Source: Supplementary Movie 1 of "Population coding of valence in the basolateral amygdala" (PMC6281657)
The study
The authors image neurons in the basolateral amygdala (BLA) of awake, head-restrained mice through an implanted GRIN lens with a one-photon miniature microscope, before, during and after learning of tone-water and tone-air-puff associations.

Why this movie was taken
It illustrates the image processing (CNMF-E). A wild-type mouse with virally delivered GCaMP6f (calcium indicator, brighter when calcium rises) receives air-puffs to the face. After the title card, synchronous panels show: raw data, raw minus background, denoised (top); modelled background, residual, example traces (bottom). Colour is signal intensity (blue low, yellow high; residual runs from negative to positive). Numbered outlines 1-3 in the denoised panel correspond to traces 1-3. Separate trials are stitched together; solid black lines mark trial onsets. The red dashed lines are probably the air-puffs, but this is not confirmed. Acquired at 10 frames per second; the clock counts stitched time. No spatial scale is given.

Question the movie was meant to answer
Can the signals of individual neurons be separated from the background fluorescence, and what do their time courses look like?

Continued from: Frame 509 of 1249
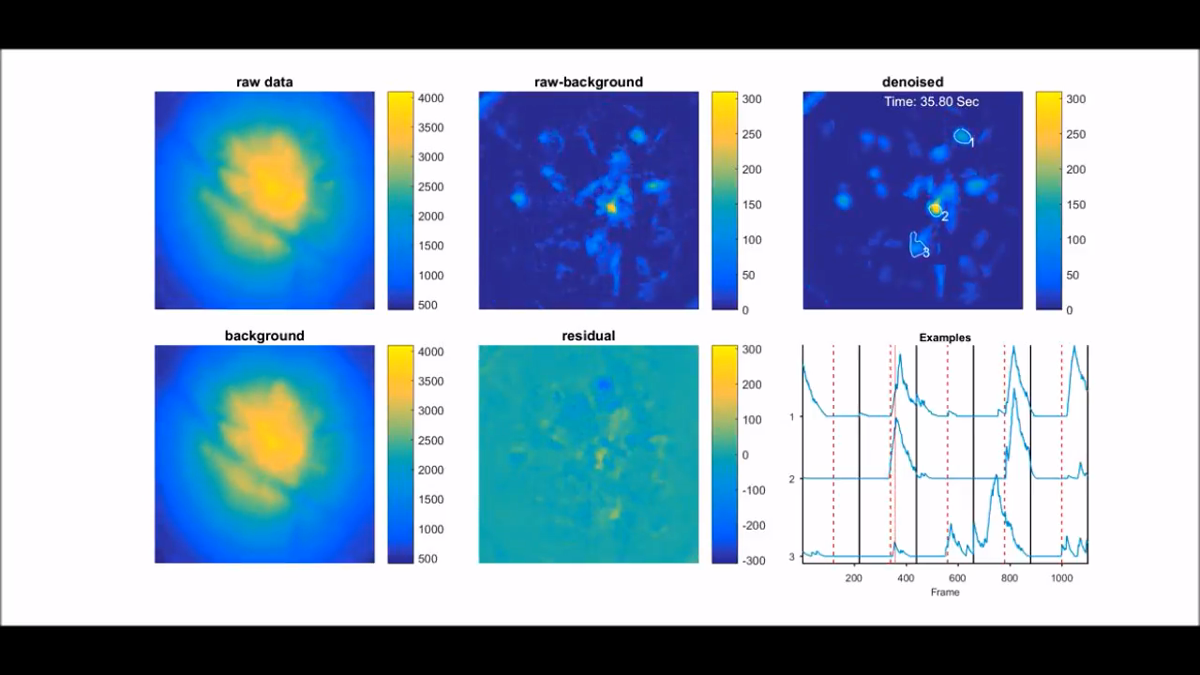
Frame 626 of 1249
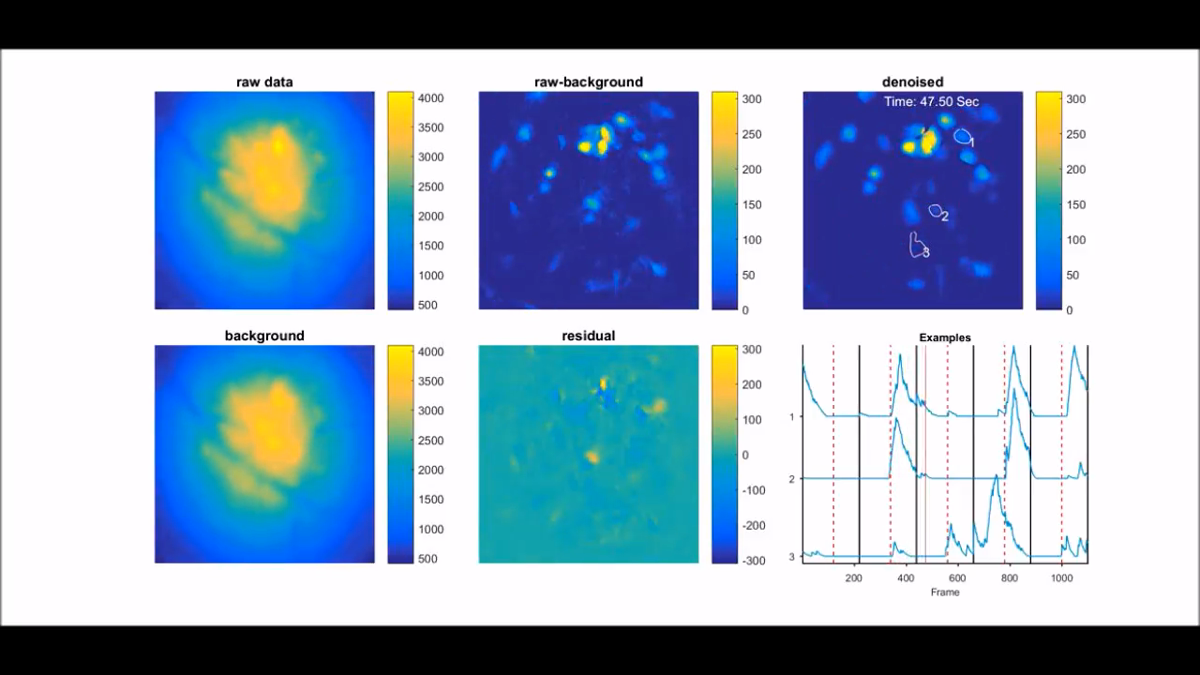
The response begun at the second dashed line passes from neuron 2 to neuron 1, then gives way to other active sets. Neuron 2 peaks near 36.2 s and neuron 1 near 37.7 s, about 1.5 s later. Both decline over several seconds, slower than GCaMP6f alone usually decays, so tapering firing probably shapes the tails. An upper central group peaks around 40 s. Then at least five scattered neurons, including the cell below neuron 1, begin to rise within about a second of each other (40.3–41.5 s) and are near maximal by 43 s. Onsets this close suggest a shared drive, 6 to 7 s after the line and so probably internal rather than a direct puff response. One of the five, near the left side, is left almost wholly in the residual beside an extracted cell, so it is probably a missed neighbour.

The abrupt dimming at the 44 s stitch cannot be read as silencing: the signals end between frames after background subtraction, while the denoised panel lets them decline more gradually, because the model treats the clips as continuous. At 46.0 s, with no line, the image shifts and the arc and elongated structures flash; one cell jumps then and several others, including the upper central group, climb over the next 2 s. Movement or arousal may accompany such spontaneous firing, though residuals there leave individual cells uncertain.

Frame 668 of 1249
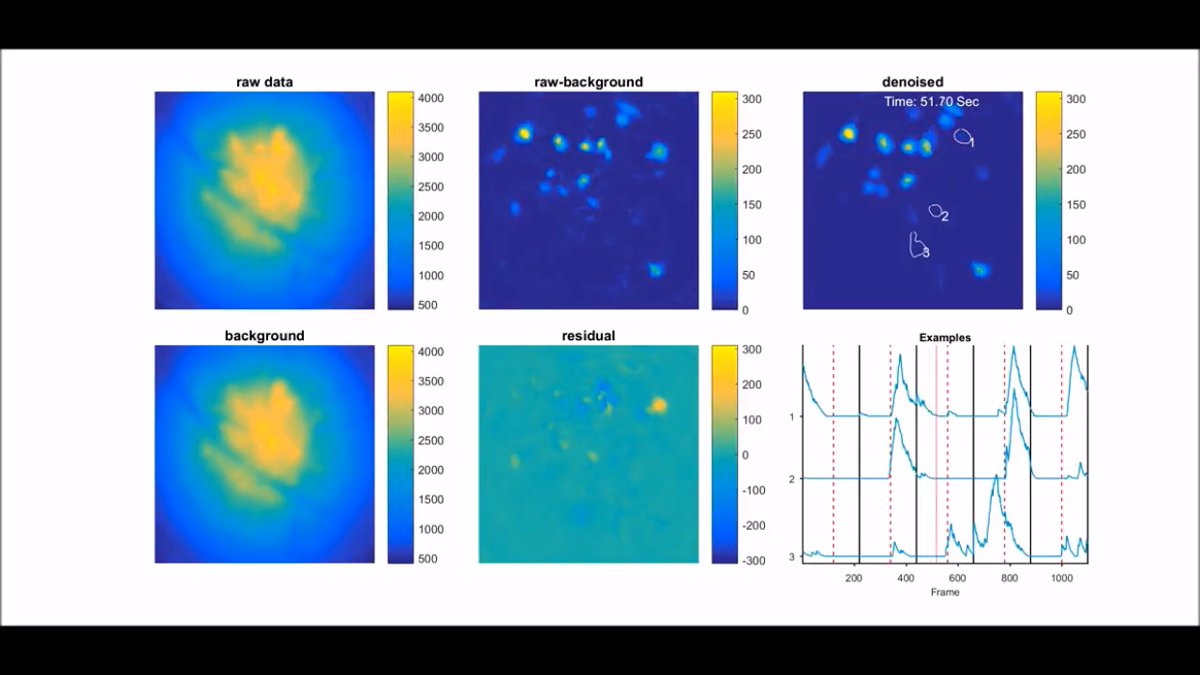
The BLA hands activity from the upper central group to other neurons, with no new dashed line until about 56 s, so this is again probably ongoing firing. The central group dims over about 4 s as its calcium clears. Meanwhile the cell just to its left peaks near 49 s, a cell near the upper left edge builds until about 50.5 s and stays bright, and one near the lower right edge, already rising since about 46 s, peaks near 49.6 s. A cell below the group joins last, from about 49.5 s, and peaks near 51 s. Such staggered courses suggest separate firing histories rather than one shared drive.

Neuron 1's small early-trial signal decays to baseline, while a soma-sized transient just beside it grows to about 49–50 s and slowly wanes. That transient is left mostly in the residual, so it is probably another missed neuron; its opposite course shows little leakage into trace 1. Neurons 2 and 3 stay quiet. Residuals in the central group shrink with its activity, fitting imperfect footprints. Elongated structures flash at 51.1 s and vanish by 51.7 s, more consistent with movement than with firing.

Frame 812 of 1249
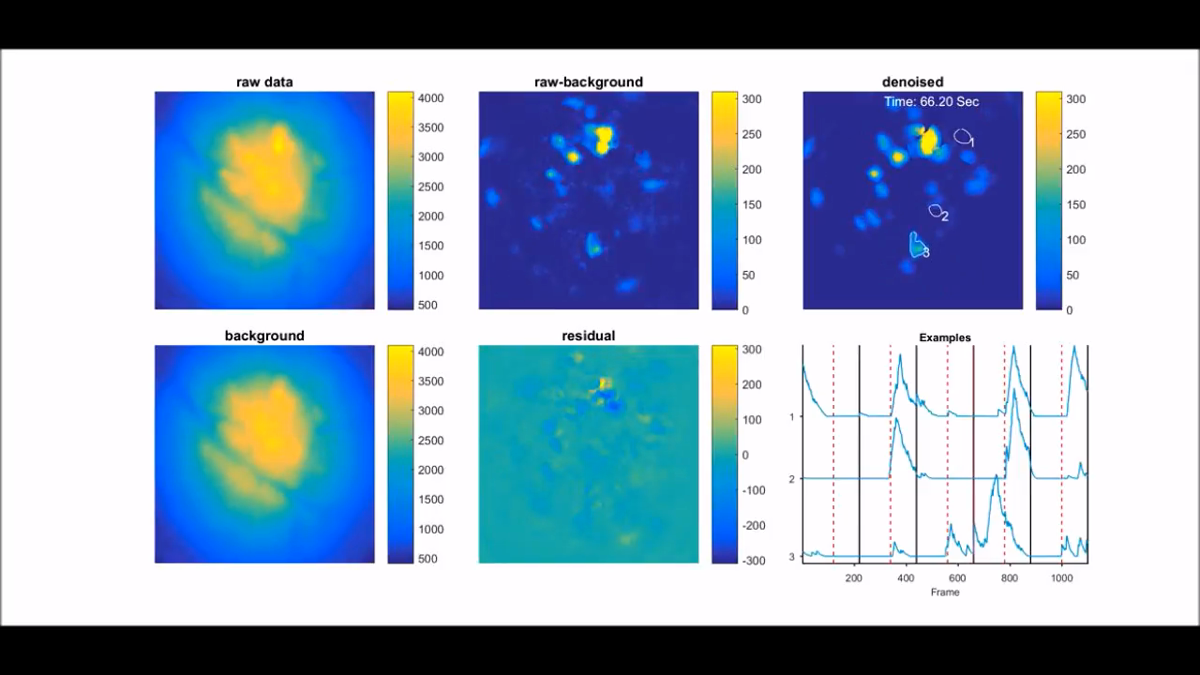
A weaker, differently composed response spans the third dashed line (56 s), but part of it comes too early to be puff-evoked. From 55.3–55.6 s, with a small image shift, neuron 3, an upper central cell and a cell to its left already start to brighten. The sharper jolt follows at 56.2 s, when the edge arc and elongated structures flash and many cells brighten weakly. Neuron 3 steps up then, peaks near 57.4 s and decays over several seconds, so the puff may have added to firing already under way, which early movement or arousal could have started. Neuron 1 makes only a small bump and 2, the strong responder last time, stays flat. The background barely changes, unlike its surge on the second trial. If these lines are puffs, recruitment varies between trials, perhaps with arousal, local inhibition or effective stimulus strength.

The field is nearly quiet by 61.3 s. Another image shift comes at 61.6 s without a line, and the same upper central cell and the cell to its left rise at once, becoming intensely bright by 63.7 s. This late burst is probably ongoing firing, strong enough to show in the raw fluorescence by 66.2 s. Adjacent positive and negative residuals there suggest misfitted footprints.

The changed cluster and brighter neuron 3 at 66.2 s follow the 66 s stitch, so their onset is unseen.

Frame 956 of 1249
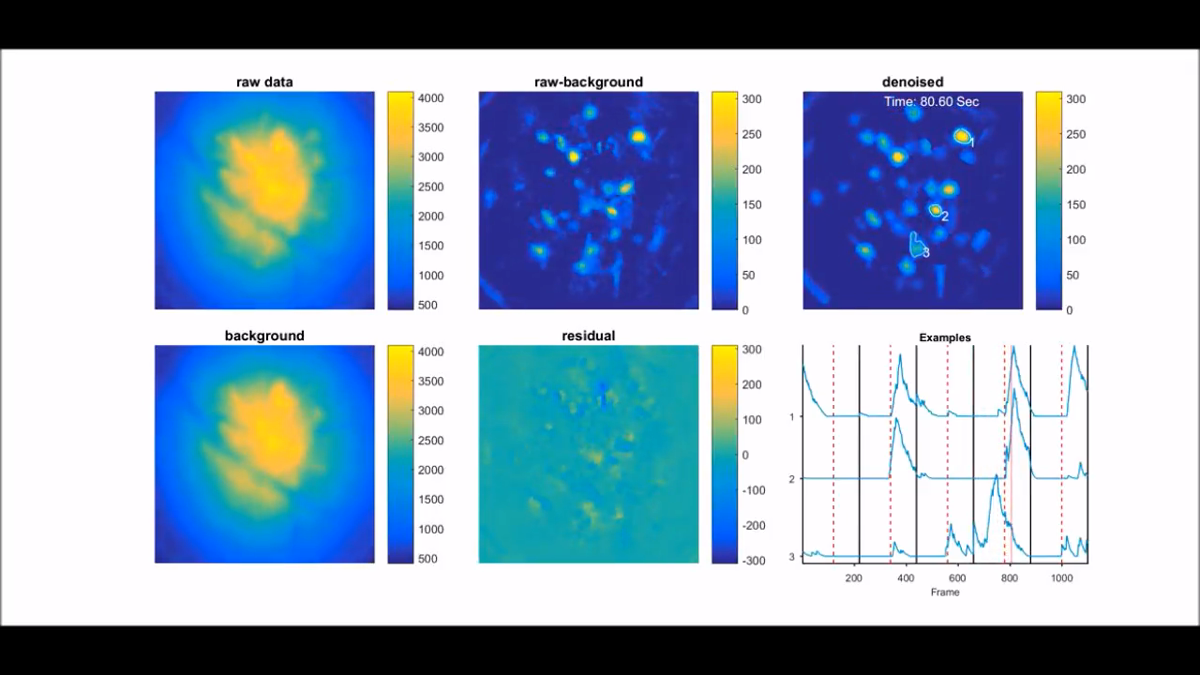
This patch of BLA enters its most active state so far well before the fourth dashed line (about 78 s), and the line then brings a jolt and a field-wide surge. Near 70 s, after a small movement, the background steps up by about 9% and stays high, while several cells around and left of the upper central pair rise over the next 2 s. Neuron 3 follows, peaks near 74–75 s and is already decaying at the line, which weakens the case that its third-trial rise was puff-evoked. No line precedes this, so it is probably internally driven or tied to arousal.

At 78.2 s the edge arc and elongated structures return with a brief image shift. By 78.8 s the whole raw field is about 25% brighter and its centre sits at the top of the intensity range, leaving a hard-edged hole after background subtraction; the sensor probably saturated, and cells there cannot be separated for several tenths of a second. Synchronous firing and neuropil input would explain so large a surge, though a focus change could add to it.

Neurons 1 and 2 are recruited together, dark at 78.2 s and bright by 80.6 s. Neuron 2 lies at the rim of the saturated area and its first step collapses by 79.1 s, so that step is probably an artefact. Its lasting climb starts near 79.4 s, about when neuron 1's does, so their order cannot be told.

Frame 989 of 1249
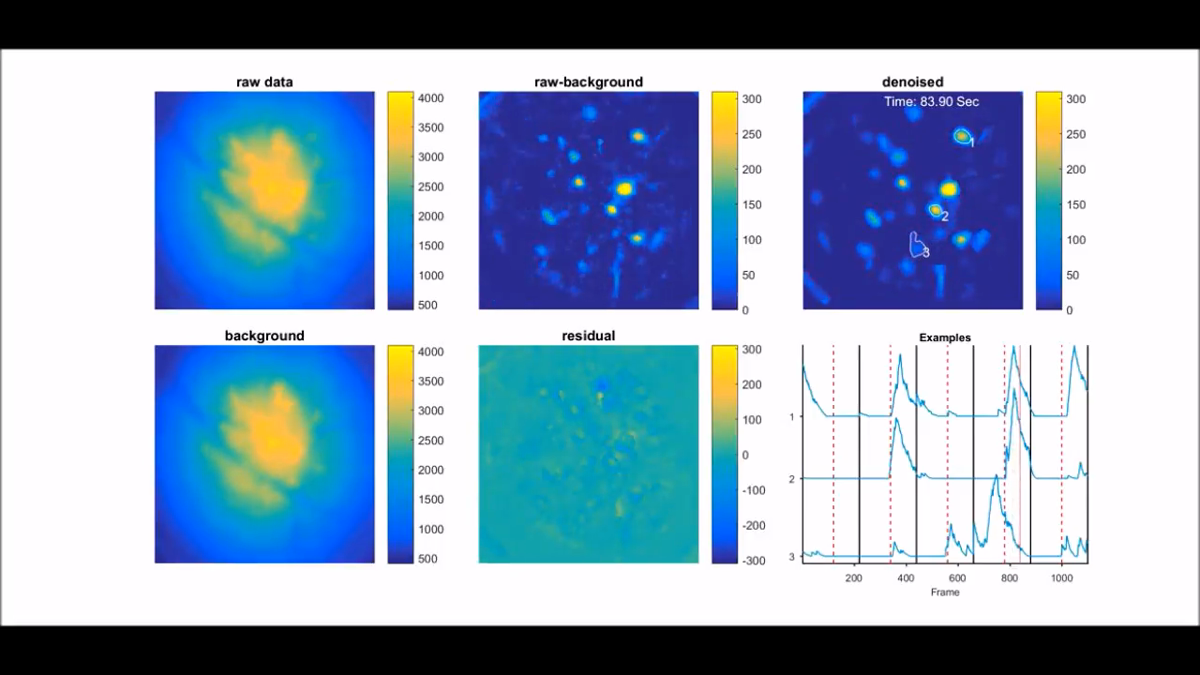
The apparent response to the fourth dashed line (78 s) now winds down in neurons 1 and 2 while other BLA neurons take over. Traces 1 and 2 peak almost together near 81.5–82 s, unlike the lag of about 1.5 s on the second trial, and both are falling by 83.9 s as spiking probably tapers. Neuron 3 continues its decline.

A cell left of centre and a lower-right one both start to rise near 80.5 s, are bright by 81.8–82.4 s and begin to wane by 83.9 s. The cell just above 2 is more striking: active at 80.6 s, it fades to its lowest at 82.4 s, then is intensely bright by 83.0–83.9 s. That looks like a second, stronger burst, about 5 s after the line, so probably delayed or ongoing firing. Neuron 2 fades beside it, showing little leakage.

The edge arc returns by 80.9 s and persists while the diffuse signal around the somata largely clears after 82.4 s, so displacement alone does not explain these separate time courses.

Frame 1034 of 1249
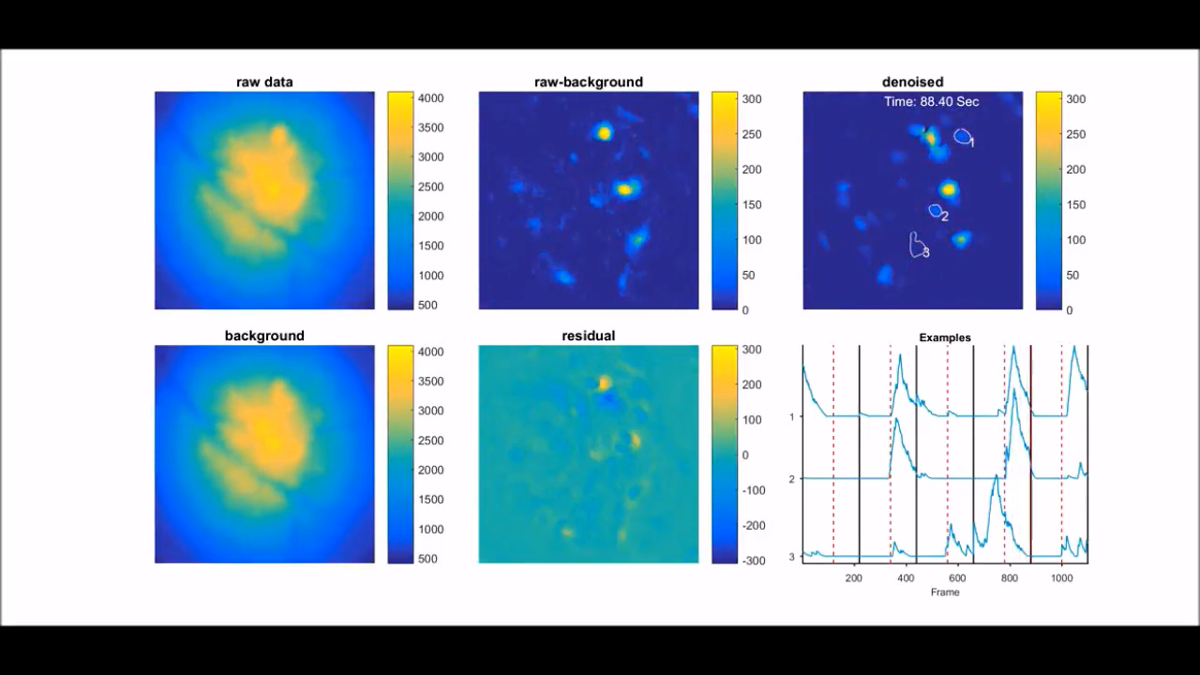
The late part of the fourth trial belongs to repeated bursts in a few BLA neurons while the response in neurons 1 and 2 dies away. Both fall gradually through 87.8 s as spiking probably tapers and calcium clears, and neuron 3 stays near baseline. An upper central cell brightens by 85.4 s and is intense by 86.3 s, about 8 s after the dashed line. Meanwhile the cell above 2 dims. The lower-right cell also wanes, then re-brightens from 86.9 s, probably firing again. Opposite changes in separate cells suggest individual spiking rather than a shared optical change.

The edge arc fades by 87.8 s while these somata remain bright. A streak near the upper edge stays mostly in the residual, so it may be a neurite or a displaced vessel edge.

The 88.4 s frame follows the 88 s stitch, so its brighter cell above 2 and newly prominent upper cell have unseen onsets. The upper cell's positive residual, with a negative patch just below, suggests that overlapping neighbours are still poorly separated.

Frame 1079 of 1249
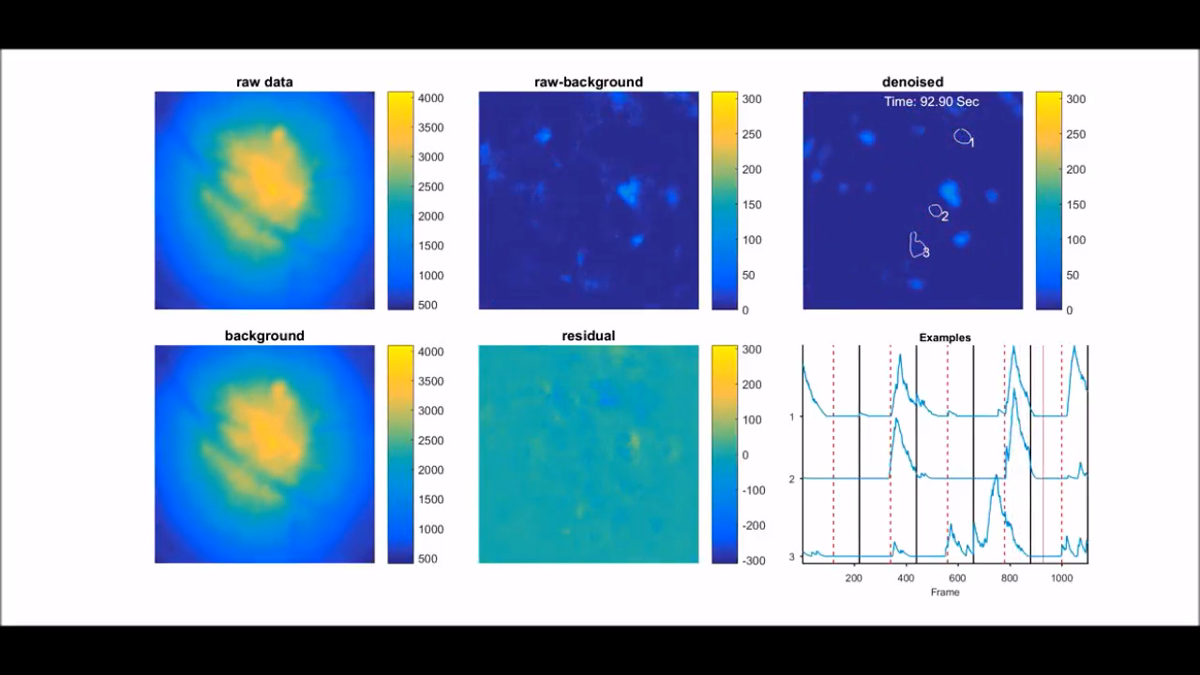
This patch of BLA quietens early in the fifth trial, with the next dashed line (100 s) still about 7 s away. The three strongest cells fade at their own rates. The upper central cell loses most of its signal by 89.9 s, the one above 2 drops mainly between 89.9 and 90.8 s, and the lower-right cell peaks near 89.3 s and wanes slowly. They probably stopped spiking at different times and then cleared calcium.

Weaker, puff-independent activity replaces them. A cell toward the upper left brightens by 90.8 s and stays active, while one right of centre joins by 92.3 s. The fading spot above 2 also broadens then, as if an adjoining neuron had begun firing. Neurons 1–3 are at baseline, giving a clean reference for the next line.

The upper cell's positive residual vanishes with its transient, fitting a missed or misfitted neuron. The negative patch below outlasts it, so the model probably assigned that neighbour more calcium signal than it had.

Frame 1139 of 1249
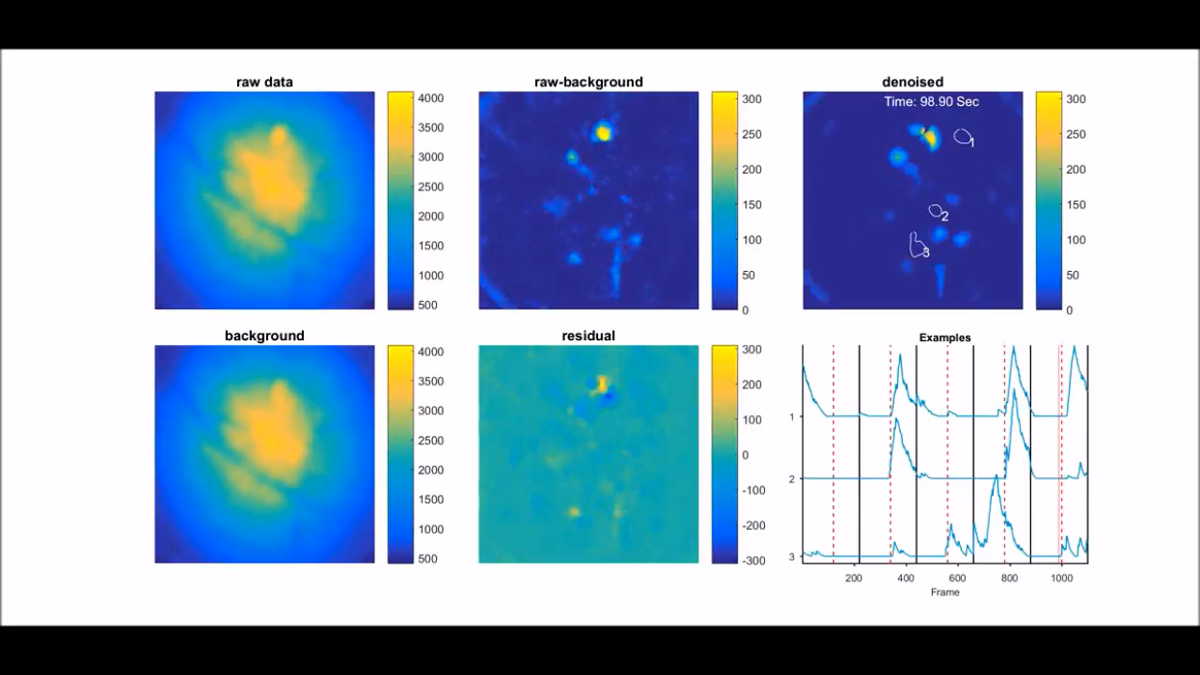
A sequence of bursts crosses this patch of BLA before the fifth dashed line (100 s), so if the lines are puffs, none is puff-evoked. The cell beside neuron 2, which had just begun to broaden the spot there, peaks near 93.8 s; it and the cell above 2 fade by 95.9 s as the lower-right cell peaks in a further burst after its earlier decline. A pair left of the upper centre joins by 95.9 s, and its left member peaks near 97.1 s. The upper central cell then climbs from 97.1 to 98.9 s, probably through sustained spiking, and becomes visible even in the raw fluorescence. Neurons 1–3 stay flat.

That upper cell is one compact soma after background subtraction, but a distorted crescent in the denoised panel, with the positive-over-negative residual returning as it fires. This favours a misfitted footprint over a separate missed neighbour. A cell below 3 is also only partly captured.

A faint stretch of the field edge and the elongated structure flash at 94.1 s, and the familiar arc returns clearly by 98.9 s with a shift of the image, again without a puff, so movement probably already contaminates the pre-line baseline.

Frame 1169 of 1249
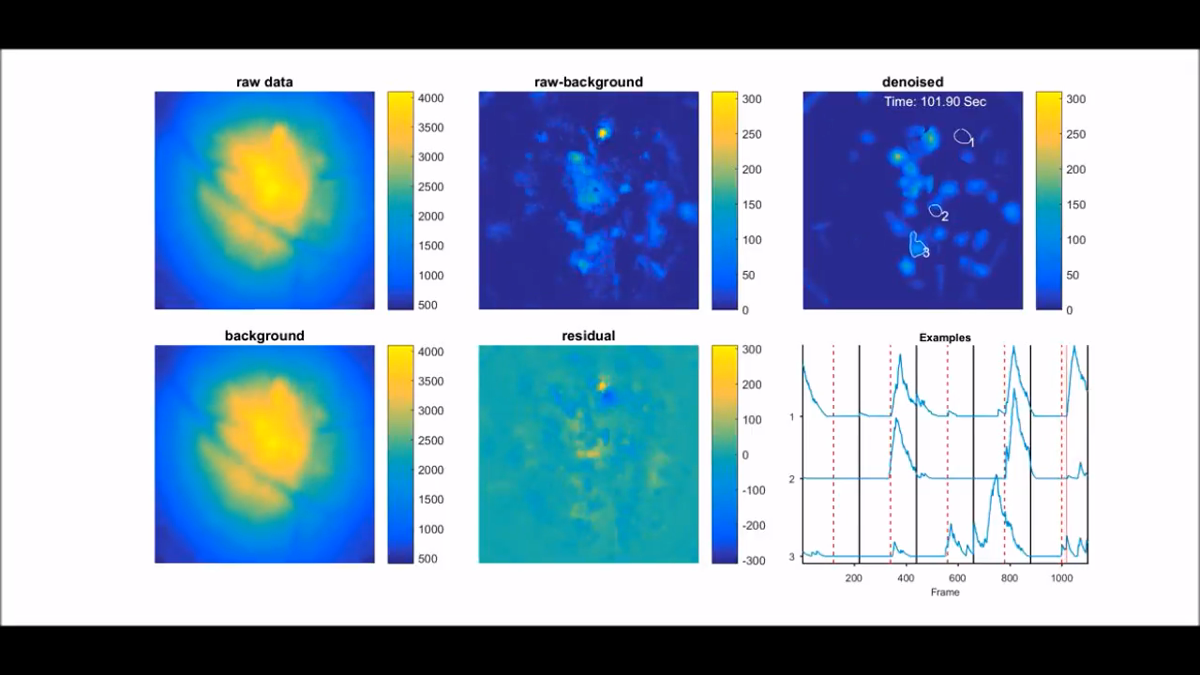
This BLA population appears to respond in two steps around the fifth dashed line (100 s). By 100.1 s, one sampled frame after it, the edge arc and elongated structure jump and a weak signal spreads above neuron 2 and around 3, as with a flinch. Trace 3 rises close to the line, restoring some weight to a puff-related response after the fourth-trial exception. The cell below 1 instead starts brightening by 99.2–99.5 s, so its onset was not puff-triggered; its recurring residual again suggests an incomplete footprint.

A stronger, field-wide surge arrives between 101.6 and 101.9 s, with the raw fluorescence and background about 10% higher and a second, sharper rise in neuron 3. The arc has almost gone by then and the image as a whole is barely shifted, so sideways movement is a poor explanation. Delayed, synchronous firing and neuropil input could cause it, but so abrupt a change also fits a shift in focus.

The upper central cell, already declining, loses more than half its signal between 101.6 and 101.9 s; falling calcium combined with background overestimated during the surge probably explains that step. Neuron 1 is still dark, but its trace starts a large rise about here, while 2 makes only a small bump, unlike their joint recruitment on trials two and four.

